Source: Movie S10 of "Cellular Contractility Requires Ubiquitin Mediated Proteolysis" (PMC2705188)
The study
The authors use time-lapse microscopy of cultured cells to study how microtubules, the RhoA pathway and the ubiquitin system relate to cell contractility, meaning changes of cell shape driven by actomyosin.

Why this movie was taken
It combines two manipulations in E36-ts41, a hamster cell line with a temperature-sensitive neddylation pathway (neddylation activates Cullin-RING ubiquitin ligases). Cells were kept at the restrictive temperature, 39.5°C, with nocodazole, which depolymerizes microtubules. Left column: non-transfected control cell. Right column: cell transiently transfected with caRhoA-GFP, a constitutively active RhoA (Q63L) fused to GFP. Top row: transmitted light, labelled DIC. Bottom row: GFP, grey on black, reporting caRhoA-GFP. Other cells or bright objects are partly in view and are not identified. The movie starts 16 hours after the temperature shift; the printed clock runs from 0 to 396 min. The frame interval is not stated and there is no scale bar.

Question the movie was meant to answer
Under these conditions, how do the shape and surface of the cell behave over time with and without caRhoA-GFP, and do the two differ?

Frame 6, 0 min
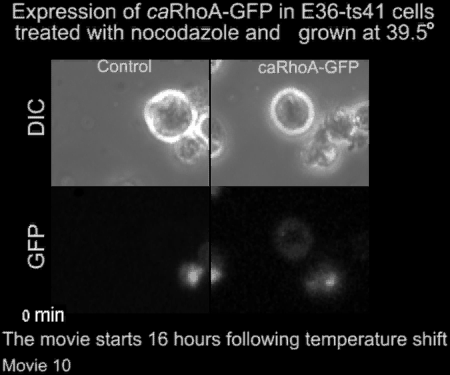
Each of these hamster cells is wrapped in a cortex of actin and myosin II under the plasma membrane, whose tension sets its shape. RhoA controls that tension: in its GTP-bound form it drives myosin through ROCK and actin assembly through formins. In other cells, losing microtubules releases the RhoA activator GEF-H1 and raises contractility (PMC7399486). Blocking neddylation is harder to predict. Cullin 3 ligases can send RhoA for degradation (PMC8443683), which would favour contraction, yet in a companion movie of this study nocodazole-treated cells of this line, kept at 39.5°C, eventually stop deforming and stay round. The experiment therefore asks whether RhoA Q63L, which cannot hydrolyse its GTP and so stays on, keeps or restores contraction in a state where it otherwise fades.

Both cells are already rounded, with bright halos typical of thick, poorly spread cells. Weak adhesion probably explains much of this, because detached cells of the same line in nocodazole also fail to spread at this temperature; the frame alone cannot exclude mitotic rounding. The control's margin is slightly uneven, while the caRhoA cell is a smoother oval. That cell carries only faint, diffuse caRhoA-GFP, whereas the control is almost at background; the stronger fluorescence comes from unidentified neighbours. One still frame cannot show whether either cortex is quiet or actively contracting.

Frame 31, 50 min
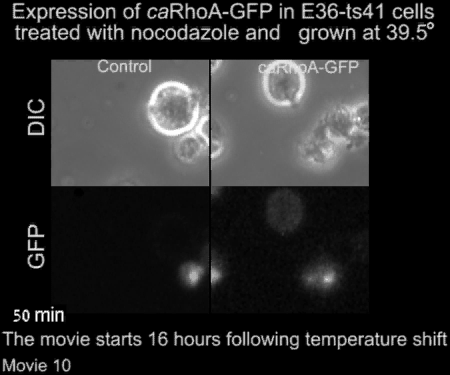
Both cortices are active rather than quiet, but the deformations are shallow. The control changes from an angular outline to a rounder one. From about 24 to 38 min its bright rim is interrupted on opposite flanks, with a small bulge on the free side; both flanks close at 40–48 min, and by 50 min both are opening again. This fits small blebs, where pressure lifts membrane off a weakened cortex before actin and myosin rebuild and pull it back, although contact with the neighbours could also distort the side facing them.

The caRhoA cell shifts between oval, blunt-cornered and round outlines, probably as tension redistributes around the cortex. From 36–38 min a notch with a small bump appears on its lower margin; it comes and goes, nearly closing at 46–48 min and reopening at 50 min. Both cells also shift position, as expected of weakly attached cells. caRhoA-GFP stays diffuse, with no clear cortical enrichment. So far, constitutively active RhoA has neither frozen the surface nor provoked obviously stronger blebbing than in the control.

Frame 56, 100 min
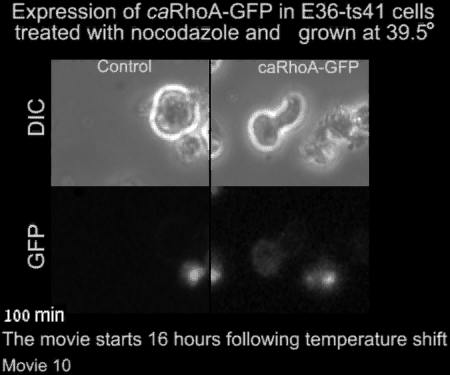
The caRhoA cell has broken its rounded symmetry, and the two cells now clearly differ. Its body narrows by 66–74 min, and from about 76 min a low-contrast protrusion swells out of the previously notched site. By 88–92 min it is a round bulb on a neck, by 96 min a club-shaped arm, and by 100 min it has widened so that the cell, after shifting sharply, is a dumbbell of two unequal lobes. Probably the cortex gave way at this weak spot and actomyosin tension elsewhere squeezed cytoplasm into the bulge, while contraction held the neck. Similar lobes form in other rounded cells after microtubule loss, including untransfected cells of this line in a companion movie before their contractions stop. Cytokinesis is unlikely, since nocodazole disrupts the spindle, but no DNA marker excludes it.

caRhoA-GFP remains diffuse, mostly in the larger lobe and barely detectable in the growing bulb, with none visibly concentrated at the neck; lobe thickness could explain the difference. The control keeps making shallow bulges and dents on its flanks, with fine projections on its free side. My earlier impression of similar activity therefore no longer holds, though one cell per condition cannot establish that caRhoA is the cause.

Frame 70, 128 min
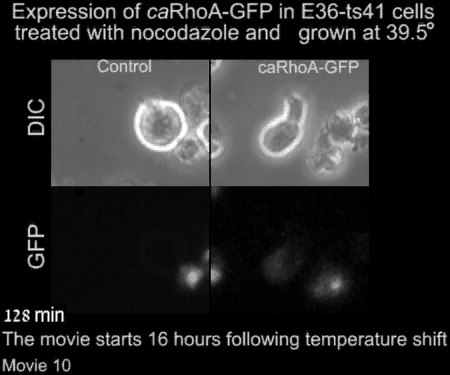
The caRhoA cell is now contracting in repeated rounds, pushing its contents between lobes and moving the constriction around its surface. By 104 min the upper lobe, the smaller one at 100 min, has become the larger, with a tight waist between them. The lobes partly merge by 110 min, two rounded lobes are back at 114 min, and a third bulb grows between them by 118 min. By 124 min the cleft has opened into one oval body carrying the bulb, which lengthens by 128 min. Such reversals within 4–6 min argue further against cytokinesis. Probably actomyosin tightens over one region and pressure inflates the most yielding one, until the cortex rebuilds there and contracts in turn.

caRhoA-GFP is brighter in the smaller lobe at 104 min. At 122–124 min, with the two lobes fused and no cleft between them, that half of the oval is still more than twice as bright as the other. Thickness or a narrow neck would not easily give this; more likely a nucleus or organelles fill the dim half and exclude the probe.

The control loses a shallow flank dent and becomes nearly round, with only small interruptions of its rim while it shifts away from its neighbours. Its cortex holds its overall shape, so the contrast has widened.

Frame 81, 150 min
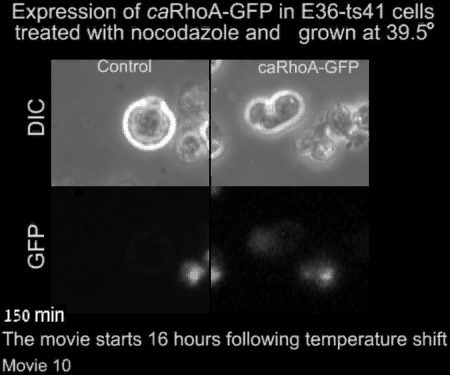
The caRhoA cell keeps contracting, but its constriction changes from a waist to mostly a one-sided cleft. At 132 min it is a dumbbell with an elongated upper lobe; by 136 min it has folded, and at 138 min the furrow cuts in from one side while the opposite margin stays nearly smooth. The smaller lobe is nearly pinched off at 146 min, then broadly rejoined at 150 min. Probably actomyosin is now tightening over one patch of cortex, bending the cell, rather than forming a complete ring.

caRhoA-GFP remains brighter in the same lobe even when that lobe is smaller, about twofold at 134 min. A nucleus or organelles filling the other lobe, or restricted mixing, could explain this; there is still no clear enrichment at the furrow.

The control stays round but keeps a small bulge at one gap in its rim, clearest at 138–146 min. The gap has moved by roughly 50–70° over the cell since about 115 min, and the texture inside the cell turns with it, so the rounded cell is probably rolling and carrying a lasting surface patch along. Blebs in other cells usually retract within 1–2 min (PMC4632591), so this suggests a lasting weak spot or repeated blebbing there.

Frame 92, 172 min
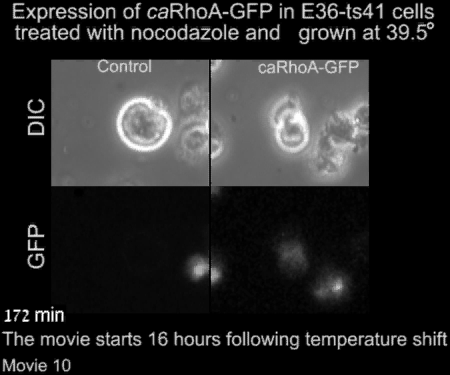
The caRhoA cell continues its contraction cycles, and the deformation now seems to swing out of the plane of view. A constriction spans the body at 154 min, and a smaller lobe bulges to one side at 158 min. At 162 min a deep one-sided cleft bends the cell into a crescent, yet by 164 min it is an upright dumbbell that has jumped sideways. Contraction on one flank probably swings or rolls this weakly attached cell. By 168–172 min its outline is much more compact, with a blurred extra lobe beside two sharper ones at 170 min and one sharp lobe over a blurred one at 172 min, so overlapping lobes are likelier than lost volume.

caRhoA-GFP follows the smaller lobe at 158 and 164 min, then merges into one diffuse patch as the lobes overlap; no furrow enrichment is visible.

The control stays round. From about 154 min its rim gap nearly closes into a shallow dent, but a cluster of small bumps persists above it to 172 min. The cortex there is probably repaired while membrane protrusions remain, so this is a lasting surface patch rather than one ordinary bleb cycle; whether it keeps blebbing cannot be told from these bumps alone.

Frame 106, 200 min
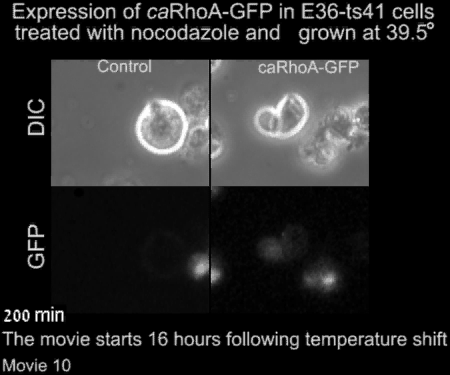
The caRhoA cell keeps contracting, now mainly by folding and reopening about one constriction rather than moving it around the surface. A third bulge beside the main lobes at 174 min is soon absorbed, and by 176 min the cell has unfolded from its compact form into two full lobes, supporting the earlier reading of overlap rather than lost volume. It folds around a deep cleft at 182–184 min, straightens into a dumbbell at 186 min, folds again at 190 min, half opens at 192 min, folds at 194–196 min and opens partly at 198–200 min. Probably actomyosin on the cleft side repeatedly tightens and relaxes, bending the cell like a hinge.

caRhoA-GFP stays brighter in the rounder lobe throughout, about three- to fourfold, so the lobes probably exchange little content now, or a nucleus or organelles exclude the probe from the other. The cleft itself shows no enrichment.

The control remains round, drifting against its neighbours by 200 min. Its rim gap travels from the neighbour-facing shoulder across the top to the opposite shoulder; the cell may be rolling, as its turning texture suggested earlier, or the weak region may be moving through the cortex.

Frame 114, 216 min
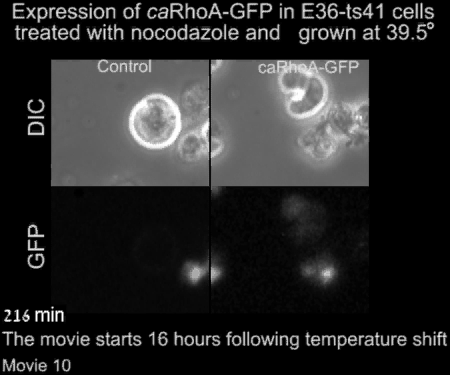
The caRhoA cell is still hinging about the same constriction, now with a hint of rhythm. It is folded at 202 min, straighter at 206, and bent into a wide V with one elongated arm at 208. The cleft closes tightly by 210 min, straightens at 214, and is folded again at 216, when the cell has also turned and jumped sideways. Folding thus recurs about every 6–8 min, probably as actomyosin on the cleft side contracts, relaxes and reassembles. Rolling could make a folded cell look straight from another angle, but the wide V closing within 2 min is hard to explain without real bending.

caRhoA-GFP stays brighter in the same rounder lobe even as the cell turns, supporting poor exchange or exclusion by contents of the other lobe; the cleft shows no enrichment.

The control stays round while drifting off its neighbours. Its rim gap remains on the far shoulder and is nearly closed at 216 min, so the weak spot can apparently be resealed, at least briefly.

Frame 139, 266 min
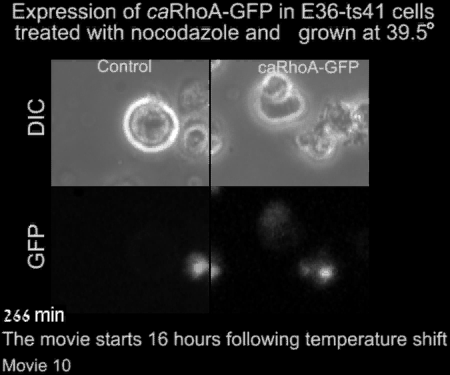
The caRhoA cell is still contracting mostly about one main constriction, repeatedly changing how its lobes fit together. A small round lobe nestles in a crescent-shaped one at 232 min, but by 238–240 min the crescent has itself split, giving three lobes. A furrow separates two elongated lobes at 242 min, three lobes show again at 248 min, and at 250 min they form a compact body with a one-sided cleft. A broad dumbbell at 258 min becomes a small lobe over a crescent again at 266 min. Probably actomyosin alternately tightens and relaxes at the main waist while weaker contractile zones come and go beside it, although tilting also alters the apparent lobe sizes. The shape changes recur every few minutes but show no regular period, so the 6–8 min rhythm was at best brief.

caRhoA-GFP stays brighter in the smaller lobe and spreads into the adjoining part of the crescent, and the difference survives when the waist looks wide at 258 min. This favours exclusion by a nucleus or organelles in the other lobe over poor exchange.

The control remains round, but its gap reopens by 220 min and stays near the top, with small projections clearest at 256–266 min; by 266 min the rim beneath them is nearly closed. The earlier resealing was therefore brief, and the patch persists.

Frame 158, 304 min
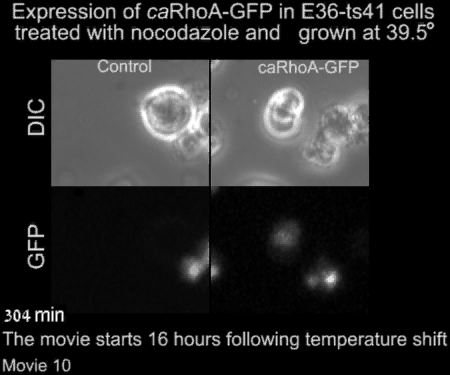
The caRhoA cell is still contracting vigorously, and its cortex yields at more than one place. At 272 min a smaller side bulge sits beside the upper lobe, giving three lobes until about 276 min. By 278 min the cell is a broad dumbbell with a one-sided cleft, which tightens into a closed fold by 282–284 min. From 286 to 298 min a small lobe mostly sits over a larger one, with several folds between them, before the cell compacts again at 304 min. Probably extra contractile zones form and dissolve beside the main one; the final compact form may be overlapping lobes, as before, rather than lost volume.

caRhoA-GFP stays brighter in the smaller lobe, with a faint second patch near the neck at 292 min that may be folded cytoplasm rather than cortical recruitment.

The control's gap closes into a shallow dent at 272 min, then reopens by 276–278 min, supporting cycles of local loosening and repair. From about 294 min it moves down onto the free flank, where small interruptions are clear at 298–304 min, while the texture inside the cell turns the same way, so the cell is probably rolling. It becomes slightly angular while pressed against its neighbours, and a second gap opens on the contact side, so contact may contribute, but it never divides into lobes.

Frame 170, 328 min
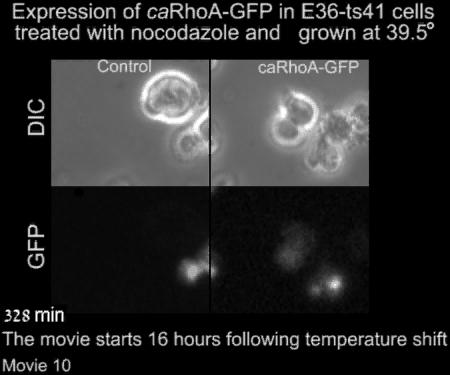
The caRhoA cell squeezes one lobe almost empty and then refills it, the most extreme asymmetry since the lobes formed. At 308 min a small bulge sits beside a round body; by 312 min it is a narrow, club-ended arm, which persists while the cell turns until 320 min. By 324 min the arm has swollen into a broad lobe while the round body has shrunk, and by 328 min two similar lobes flank a tight waist. Probably cortical contraction held the arm narrow, then relaxed there as tension around the body drove cytoplasm back through the neck.

caRhoA-GFP fills the round body, is barely detectable in the thin arm, and appears faintly in that lobe as it widens. This weakens my account of a nucleus always occupying the dim lobe, since one would hardly fit in so narrow an arm; thickness and cytoplasmic flow must contribute.

The control becomes angular, then rounder as it moves off its neighbours by 324 min, with a shallow bulge at the gap on its neighbour-facing flank. It still never forms lobes.

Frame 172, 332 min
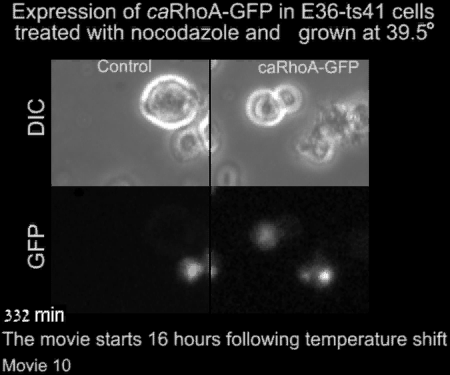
The caRhoA cell reverses the refilling of its dim lobe within about 4 min. The two similar lobes at 328 min turn to lie side by side by 330 min, broadly joined with a one-sided cleft. By 332 min the dim lobe is a small sphere attached to a larger round one, and the cell has shifted away from its neighbours. Probably actomyosin tightened around the dim lobe and pushed cytoplasm back through the neck as the other cortex yielded, although tilting could exaggerate the difference.

caRhoA-GFP supports this: it spans both lobes at 328 min, then gathers into a brighter, compact patch in the large lobe and is barely detectable in the small one. The large lobe's rounder, probably thicker form would also brighten the signal, so local enrichment of the protein need not be involved. The neck shows none.

The control smooths its shallow lower dent by 332 min and stays nearly round, with a rim irregularity on its neighbour-facing side and its long-lived gap still faintly open on the free flank.

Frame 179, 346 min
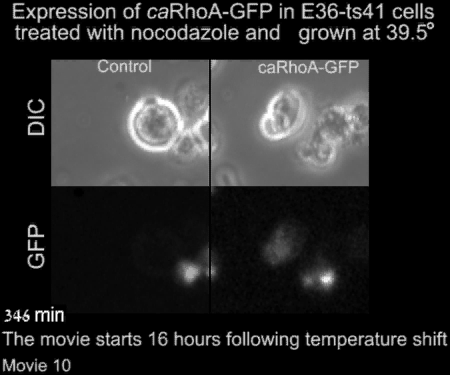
The caRhoA cell again refills its dim lobe, so cytoplasm is shuttling back and forth through the neck. The small sphere of 332 min nearly matches its partner within 2 min, and by 336–342 min two similar lobes abut along a broad cleft. By 344 min the balance has tipped: the formerly large lobe is the smaller one, on a distinct neck. At 346 min the cell is a compact, folded body with a one-sided cleft and a smooth opposite margin. Probably actomyosin tension rose around the large lobe as the cortex of the other yielded, then tightened on one flank to bend the cell.

caRhoA-GFP in the refilling lobe roughly triples between 332 and 336 min as the compact patch dims by about a third, supporting cytoplasmic flow through an open neck. At 344 min the smaller lobe is still about twice as bright, so thickness alone cannot explain the difference; incomplete mixing or organelles displacing the probe probably contribute. The neck shows no enrichment.

The control is slightly angular at 334 min, then rounds up. Its rim gap travels from the free flank over the shoulder to the top by about 340 min, holding a small bump by 346 min. The same surface patch has probably turned with the cell, rather than a fresh site opening.

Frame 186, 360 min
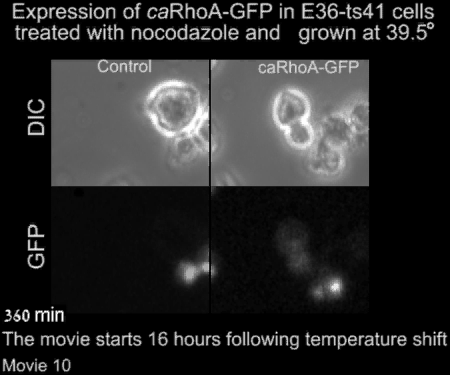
The caRhoA cell keeps folding and reopening, then rebuilds a dumbbell. At 348 min a small round lobe nestles in a crescent-shaped one, and by 350 min the whole body is bent around a deep one-sided cleft. It is a compact oval at 354 min. The small lobe protrudes at 356 min, tucks back at 358 min and is carried on a sharp neck by 360 min. Probably tension on one flank bends the cell, then contraction around the waist separates the lobes, although tilting may create part of the tucking.

caRhoA-GFP is brighter toward the small lobe at 348 min but spans both lobes by 360 min, favouring an open neck with incomplete mixing. It remains too diffuse to show cortical recruitment.

The control deforms more than in recent notes. By 354 min it has shifted onto its neighbours, with an interrupted rim and faint projections on its free flank, suggesting blebs; by 360 min that flank has largely closed into a corner and a dent. The weak spot may have rolled there or formed anew, but the cell still forms no separate lobes.

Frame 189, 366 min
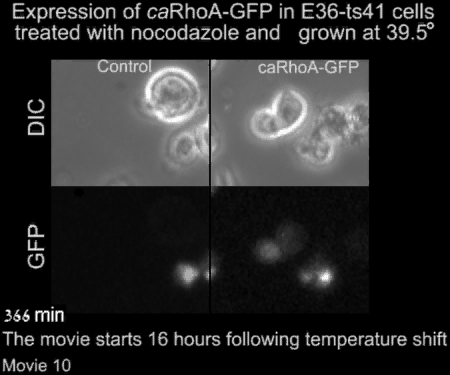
The caRhoA cell turns its ring-like waist into one-sided contraction again, going from dumbbell to folded body in about 4 min. At 362 min the neck is indented on both sides. By 364 min one margin has smoothed while the larger lobe narrows and elongates, and by 366 min the two lobes are bent around a sharp cleft with a continuous, smooth opposite margin. Probably actomyosin relaxed on one side of the waist and kept pulling on the other, although rolling may have helped turn the cell.

caRhoA-GFP brightens steadily in the small lobe from 360 to 366 min, by about half, while the larger lobe dims only slightly to 364 min and is brighter again at 366 min. The cell's total signal rises as well, so focus or orientation contributes and the probe need not have been transferred between lobes; thickening of the small lobe, or organelles moving into its partner, could add to the difference. The cleft shows no enrichment.

The control moves off its neighbours and loses its corner and dent by 364 min, so contact probably contributed to that angular shape. Small bumps remain at a rim gap on its free flank, consistent with continued local blebbing under an otherwise round cortex.

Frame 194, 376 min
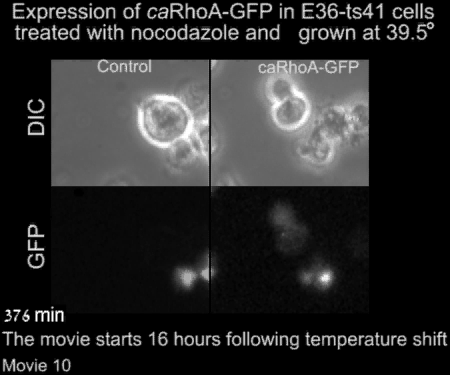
The caRhoA cell completes another cycle of folding and reopening, tightly folded to dumbbell in about 8 min. At 368 min its lobes are pressed side by side around a deep, narrow cleft, with the opposite margin smooth. By 370–372 min the body is compact, with a small lobe lying over the larger one. That lobe nestles against a crescent at 374 min and is carried on a neck indented from both sides at 376 min. Probably one-sided actomyosin tension relaxed and contraction spread around the waist, but the overlap and the small lobe's blur at the end suggest tilting contributed.

caRhoA-GFP dims by 370 min, brightens over the small lobe at 372–374 min, then spans both lobes. Such quick reversals favour focus and orientation over net protein accumulation; the neck shows no enrichment.

The control shifts back onto its neighbours. Its gap on the free flank narrows at 370–372 min, then is open again on the upper free shoulder at 374–376 min, so the same patch has probably turned upward with the cell and been only briefly repaired; it still forms no lobes.

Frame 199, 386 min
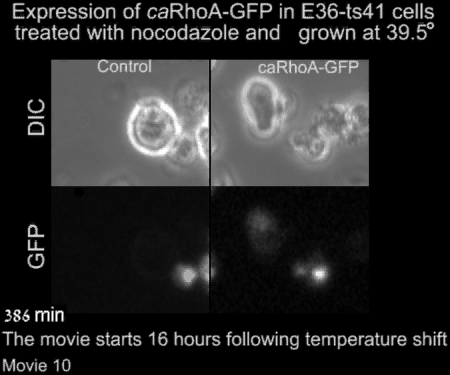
The caRhoA cell lets its waist relax almost completely, and the two lobes merge into one elongated body, much as they did near 124 min. The blurred small lobe at 376 min widens by 378–380 min while its partner shrinks, suggesting cytoplasm moved through the neck. By 382 min one side of the waist is smooth and the other keeps a cleft with small bumps. By 384–386 min the cleft has opened into a tapered oval with a low-contrast cluster of bumps on that flank. Probably the contractile band slackened and the lobes fused; the cluster may be a small, out-of-focus lobe or folded membrane left at the old cleft, or blebs on weak cortex.

caRhoA-GFP stays about 1.6 times brighter in the upper half even with the lobes broadly joined, so a narrow neck cannot be what maintains the difference; organelles or thickness are likelier. The bumps show no enrichment.

The control becomes briefly pear-shaped at 380–384 min, its narrow end at the rim gap as this passes over the shoulder, with its neighbours flattening the other side. It then rounds up, with the gap and small bumps at the top by 386 min, as if the cortex yields most at this patch.

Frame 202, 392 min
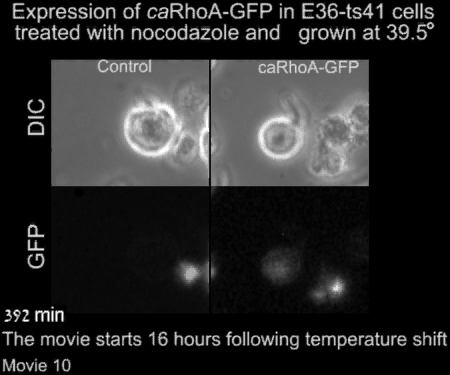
The caRhoA cell gathers nearly all its contents into one body and reduces the rest to a thin, curved arm. At 388 min the tapered oval has turned and shortened, with the low-contrast arm rising from its formerly bumpy flank. The body narrows toward that arm at 390 min and is almost spherical by 392 min, with the arm longer. Probably the cortex around a second lobe contracted and emptied it into the body, as in the 308–320 min episode. The bumps at 386 min were therefore more likely this collapsed lobe or folded membrane than fresh blebs.

caRhoA-GFP stays uneven as the body rounds: one half remains about 1.4–1.7 times brighter than the other, as before the lobes fused. So even in a single sphere the probe does not even out, which fits a nucleus or organelles excluding it from part of the body better than slow mixing through a neck. The arm is barely detectable, as expected if it holds little cytoplasm.

The control stays broadly round, but protrusions at its top patch project farther by 390–392 min while the rim beneath them closes and flattens. Local blebbing may have strengthened and been walled off by rebuilt cortex; no lobes form.

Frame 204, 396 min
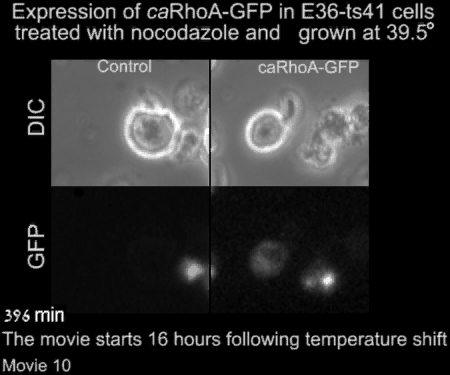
The caRhoA cell holds nearly all its contents in one taut body while its emptied lobe shortens. The arm lies along the body's flank at 394 min and is a shorter, curved stub with a broader end by 396 min, as the body becomes a tilted oval. Probably its cortex is retracting or beginning to refill, although tilting could also shorten it.

caRhoA-GFP now leaves a dim patch on the arm-facing side of the body. A nucleus or organelle cluster squeezed in from the emptied lobe could exclude the probe; the faint edge around the patch is too weak to show cortical recruitment.

The control's rim is nearly continuous and flattened beneath its persistent bumps, suggesting local cortical repair. Over the movie it kept one turning patch of small protrusions but stayed one rounded body, whereas the caRhoA cell repeatedly constricted, folded and exchanged contents between lobes. In a companion movie, untransfected cells of this line in nocodazole at 39.5°C form similar lobes for hours and then stop. Active RhoA therefore probably keeps this cortex contracting after it would otherwise fall quiet, rather than creating a new behaviour, but one cell each cannot prove it.

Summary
Each rounded cell is shaped by an actomyosin cortex that squeezes its pressurized cytoplasm. Active RhoA drives this cortex through ROCK and formins, and nocodazole normally raises its activity. In companion movies of this study, however, nocodazole-treated cells of this line lose their contractions after hours at 39.5°C, so failing neddylation appears to quiet the cortex. Both cells here start round with shallow surface activity (0–50 min).

The caRhoA cell then breaks symmetry: a bulge grows from about 76 min at an earlier notch and makes a dumbbell by 100 min. For the rest of the movie it constricts, folds around one-sided clefts, reopens and exchanges contents between two or sometimes three lobes, often within 2–8 min. One lobe is a thin arm at 312–322 min, refills by 324–328 min, and an arm forms again at 388–396 min. Probably actomyosin tightens locally, cytoplasm inflates the most yielding cortex, and that cortex rebuilds and contracts in turn; rolling and tilting distort some views. caRhoA-GFP stays diffuse, without clear cortical or furrow enrichment.

The control keeps one body throughout. A single patch of small bumps, at a rim gap that closes and reopens, moves around it as the cell turns.

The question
The two cells differ. The control stays broadly round, with shallow dents and small bumps (172, 304, 366, 396 min). The caRhoA cell, round at 0 min, is deformed as a whole from about 90 min: dumbbells (100, 186 min), one-sided folds (162, 366 min) and an emptied lobe (312, 396 min). Active RhoA therefore does not freeze the surface, and large shape changes occur here only in the cell carrying it.

The companion movies give this a direction. Untransfected cells of this line under nocodazole at 39.5°C show similar lobes and arms first, then round up and stop, and dominant-negative RhoA leaves a nocodazole-treated NIH3T3 cell round. The likeliest reading is that active RhoA sustains or restores contraction once loss of neddylation has silenced it, placing RhoA activity downstream of neddylation or in parallel with it. The movie alone answers only partly: with one cell per condition and no GFP-only cell, it cannot show that caRhoA is the cause or whether this cell had ever stopped contracting.

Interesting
First, deformation cycles although RhoA Q63L should stay on. Timing may therefore be set downstream, by myosin, actin turnover or pressure, or by endogenous RhoA regulation. Recurrence is clear and this explanation moderately likely, but no regular period holds over the movie; the 6–8 min spacing at 202–216 min was brief. Imaging a RhoA-GTP sensor with myosin, then inhibiting ROCK, would test it.

Second, caRhoA-GFP stays brighter in one part of the cell even when no neck divides it: more than twofold within a fused oval at 124 min, and about 1.6-fold in the single body at 388–396 min. A nucleus or organelles excluding the probe is likelier than slow mixing, because a fused body should mix, but thickness and focus also matter. Confocal imaging with DNA and volume markers, plus photobleaching one lobe, would separate these.

Third, the control's rim gap can be followed around the cell for hours, and in several episodes the cell's internal texture turns with it (about 70° at 114–150 min, about 115° at 290–328 min). This favours one lasting surface patch on a rolling cell over new weak spots, with moderate confidence; a second gap appears when the cell presses on its neighbours and may be a contact effect. Its bumps last longer than blebs usually do, so their nature is open. Labelled actin, myosin and ezrin in isolated, tethered cells would test it.

